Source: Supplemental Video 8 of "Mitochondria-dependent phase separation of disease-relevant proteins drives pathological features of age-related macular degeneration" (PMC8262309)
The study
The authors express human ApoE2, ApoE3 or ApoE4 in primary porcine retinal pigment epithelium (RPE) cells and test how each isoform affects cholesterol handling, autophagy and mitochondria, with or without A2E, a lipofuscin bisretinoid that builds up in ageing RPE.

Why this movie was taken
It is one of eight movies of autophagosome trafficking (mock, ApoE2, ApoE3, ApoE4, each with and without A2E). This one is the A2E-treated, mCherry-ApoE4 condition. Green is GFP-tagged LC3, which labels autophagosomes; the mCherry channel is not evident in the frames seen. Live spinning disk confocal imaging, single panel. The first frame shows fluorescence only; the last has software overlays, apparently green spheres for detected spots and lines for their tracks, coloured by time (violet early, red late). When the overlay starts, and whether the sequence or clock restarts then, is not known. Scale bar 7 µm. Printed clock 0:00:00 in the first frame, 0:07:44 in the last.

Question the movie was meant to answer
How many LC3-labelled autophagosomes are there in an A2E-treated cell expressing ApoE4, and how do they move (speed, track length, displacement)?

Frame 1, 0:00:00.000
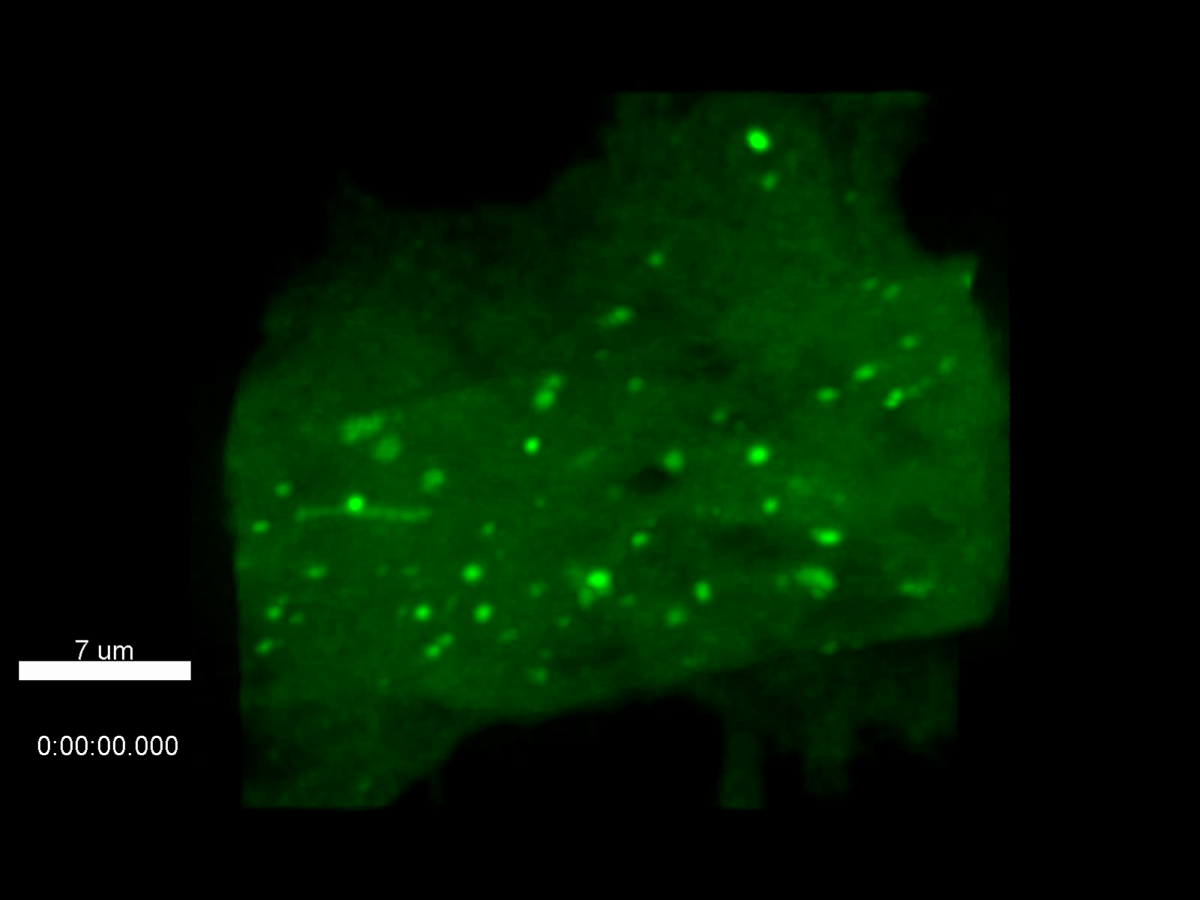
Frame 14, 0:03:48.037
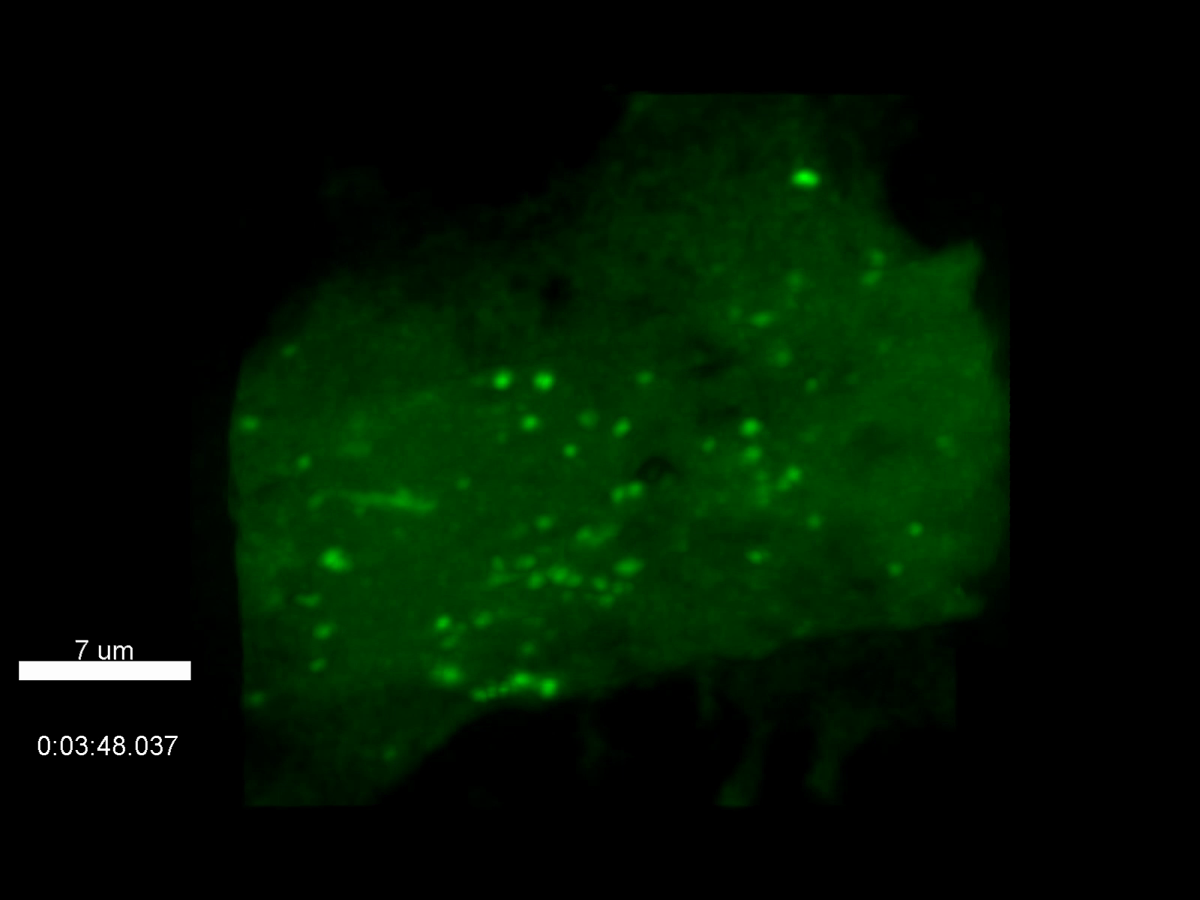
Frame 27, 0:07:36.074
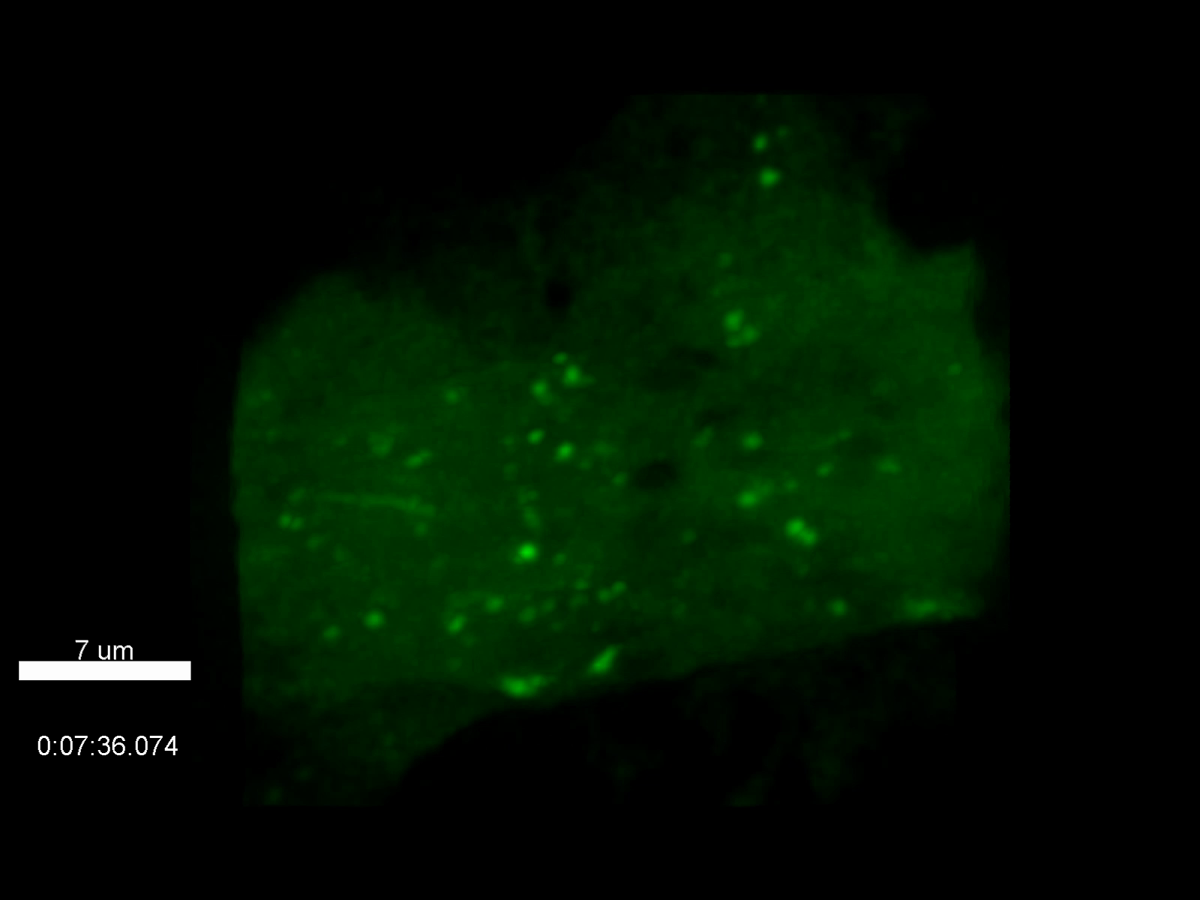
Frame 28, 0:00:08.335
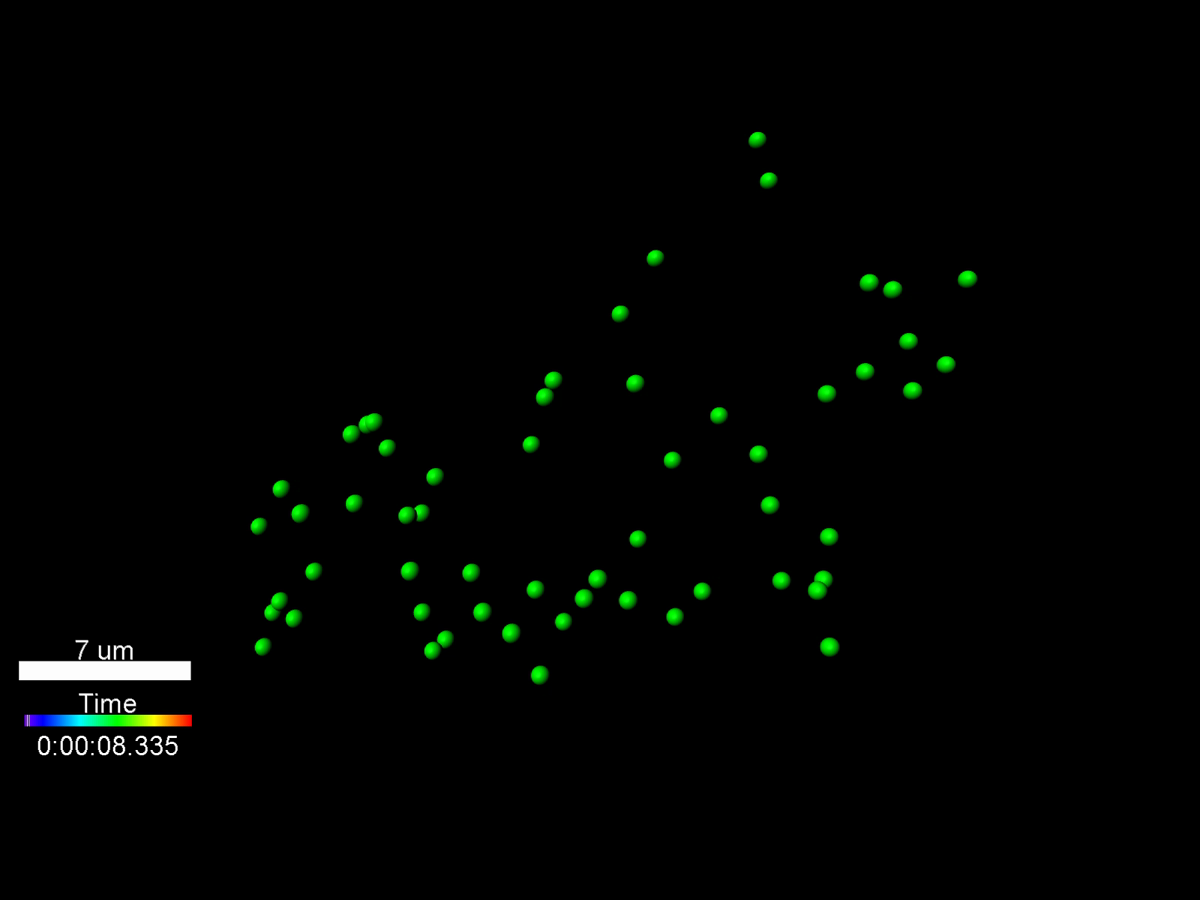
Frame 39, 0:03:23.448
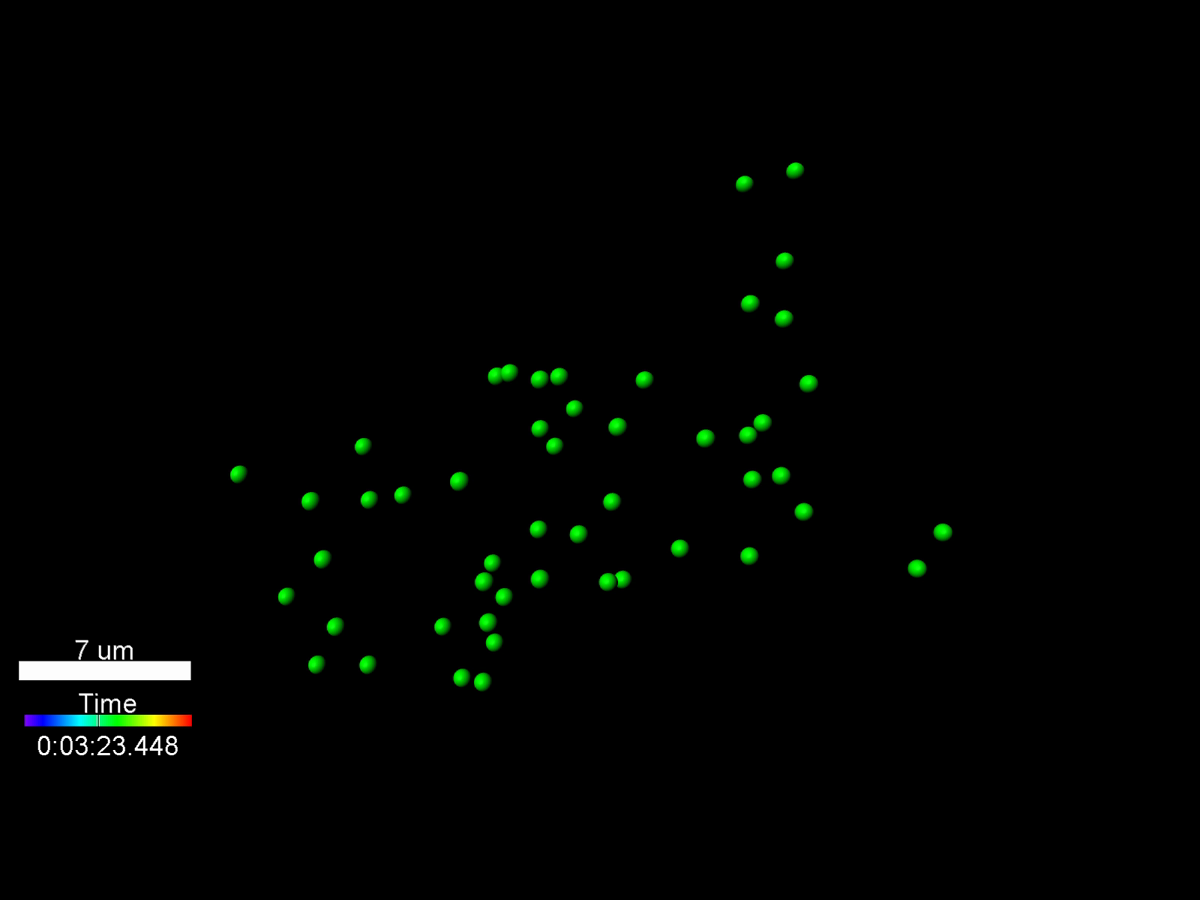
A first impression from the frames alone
One LC3-positive strand keeps its length of about 5 µm for over seven minutes while it bends, and carries a punctum both ways. Seen: the strand is nearly straight at 0:00, gently bowed or wavy around 4:05-5:33, and nearly straight again but fainter by 7:18-7:36. Its length stays close to 5 µm and its position holds. A punctum shuttles along it until about 2:40. No other object in the cell looks like it. Known: autophagosomes are normally round or cup-shaped, so a stable 5 µm LC3 line is not an ordinary one. Inference: constant length with bending suits an anchored semi-flexible element, such as an LC3-decorated stable microtubule bundle. An LC3-coated tubule from an enlarged autolysosome, an elongated mitochondrion being marked, or an LC3-coated protein fibre are alternatives. A growing or retracting tubule is less likely because the length does not change. Whether A2E or ApoE4 matters is unknown.

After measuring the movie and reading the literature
One long-lived, thin LC3-bright strand, identity unknown
In one pig retinal pigment cell, a single thin strand about 5.5 µm long, labelled by the autophagy marker LC3, stays in place for 7.6 minutes while it bends; one end looks steadier than the other, and what it is (cilium, membrane tubule, microtubules or protein fibre) was not tested.

What the strand is has not been tested: no ciliary, tubulin, lysosomal or p62 marker and no lipidation-deficient LC3 control exist for this movie. What follows is shape and behaviour of 1 strand in 1 cell.

Autophagosomes here are round, moving spots. In the left half of the cell lies a thin line of LC3 signal, visible in 27 of 27 raw frames, or 7.6 minutes. It is about 0.45 µm wide after blur and roughly 5.7 µm long. It bends gently and shows no net growth. Length constancy is known only to about a tenth at best: other tracings scattered more, because neighbouring spots join it or its dim end is lost.

One end looks steadier. The right end varies by about 0.1 µm in the first two thirds; the left tip varies by 0.2 to 0.6 µm and is dimmer. A dim end is also located less precisely, so tethering is suggested, not shown.

The first reader's shuttling punctum is there, but it does not stop at 2:40. It ranges over about 3 µm, stays near the right third, and is gone by about 4:20, while the brightest puncta elsewhere keep their contrast. Fusion, degradation or leaving the imaged depth cannot be told apart; the strand does not brighten lastingly. Fading of the strand is mostly shared bleaching.

The reader's microtubule bundle remains possible (18%), although acetylated tubulin is low on average in ApoE4 cells with A2E. LC3-coated tubules are known, but those described grow, contract and branch. A reading the first reader did not list, a primary cilium, is my leading guess at 35%: the shape fits, and the cells were serum starved, which induces cilia. Against it, LC3 along cilia is described as puncta, mature RPE seldom keep cilia, and 5 of 5 other cells lack such a strand.

That count, 0 of 5 other movies, also means nothing follows about A2E or ApoE4, with one cell per condition. A shorter beaded line in S4 stays unclassified.

The source paper does not mention the strand. Figure 2 and Supplementary Figure S2 were viewed; S2A shows this cell with tracks over the site. Strand pieces may have been counted as autophagosomes, by inference.

Deciding test: ARL13B and gamma-tubulin, LAMP1, and lipidation-deficient LC3. As it stands, a real but single and unidentified object.

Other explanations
1. LC3-coated membrane tubule held at one end, about 22%. For: LC3-positive tubules exist; punctum stays on it and disappears there. Against: the tubules described extend, contract and branch; no lasting transfer of signal to the strand. Test: LAMP1, lipidation-deficient LC3; cannot be run.
2. LC3 on a stable microtubule bundle (first reader), about 18%. For: punctum moves along its line; LC3 is a microtubule-associated protein (established). Against: an isolated 5.5 µm piece, and acetylated tubulin is low on average in ApoE4+A2E cells (Fig 1E), though an average does not exclude one bundle. Test: tubulin, nocodazole; cannot be run.
3. Protein fibre that binds or consists of GFP-LC3, about 15%. For: stable, thin; overexpressed BacMam LC3B-GFP. Against: nothing specific. Test: p62; cannot be run.
4. Marked mitochondrion, surface fold or fibre outside the focal cell, about 10%. Against: narrow and isolated. Depth unknown.
5. Moving-punctum smear or repeated-frame artefact, under 1%: in place over 27 distinct frames.

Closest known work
Nearest on LC3 lines: PMC5632962 (opened, passages): LC3-labelled tubules in infected CHO cells. Same: LC3 on long thin structures, live. Differs: they extend, contract and branch, and come from bacterial phagosomes.
PMC4741026 (opened, passages): review, LC3 and GABARAP as discrete puncta along cilia. Same: LC3 at a long thin organelle. Differs: punctate, no such live strand in the passages read.
PMC8355725 (opened, passages): autophagy-cilium links, serum starvation as inducer.
PMC8500982 (opened, passages): cilia in RPE, few and short when mature.
PMC4324942 (search listing only): autophagy and ciliogenesis in htRPE cells.
Left as new: only the single steady strand with a resident punctum in primary RPE, without identity.

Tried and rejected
Automatic length from the ridge trace joined neighbours, and per-frame half-maximum lost the dim end; ends were remeasured on a time-filtered kymograph, itself limited by smoothing. Drift of up to 7 px in y and 0.2 px in x cannot explain left-tip shifts in x, though it can add to y motion (7 px = 0.29 µm), so the y difference between ends is weak evidence. Top-edge line in S1 is a wedge at the crop border that breaks up. Transfer of punctum signal into the strand not supported. Position over a nucleus could not be judged. Whole-field ridge search swamped by crop borders, then masked.

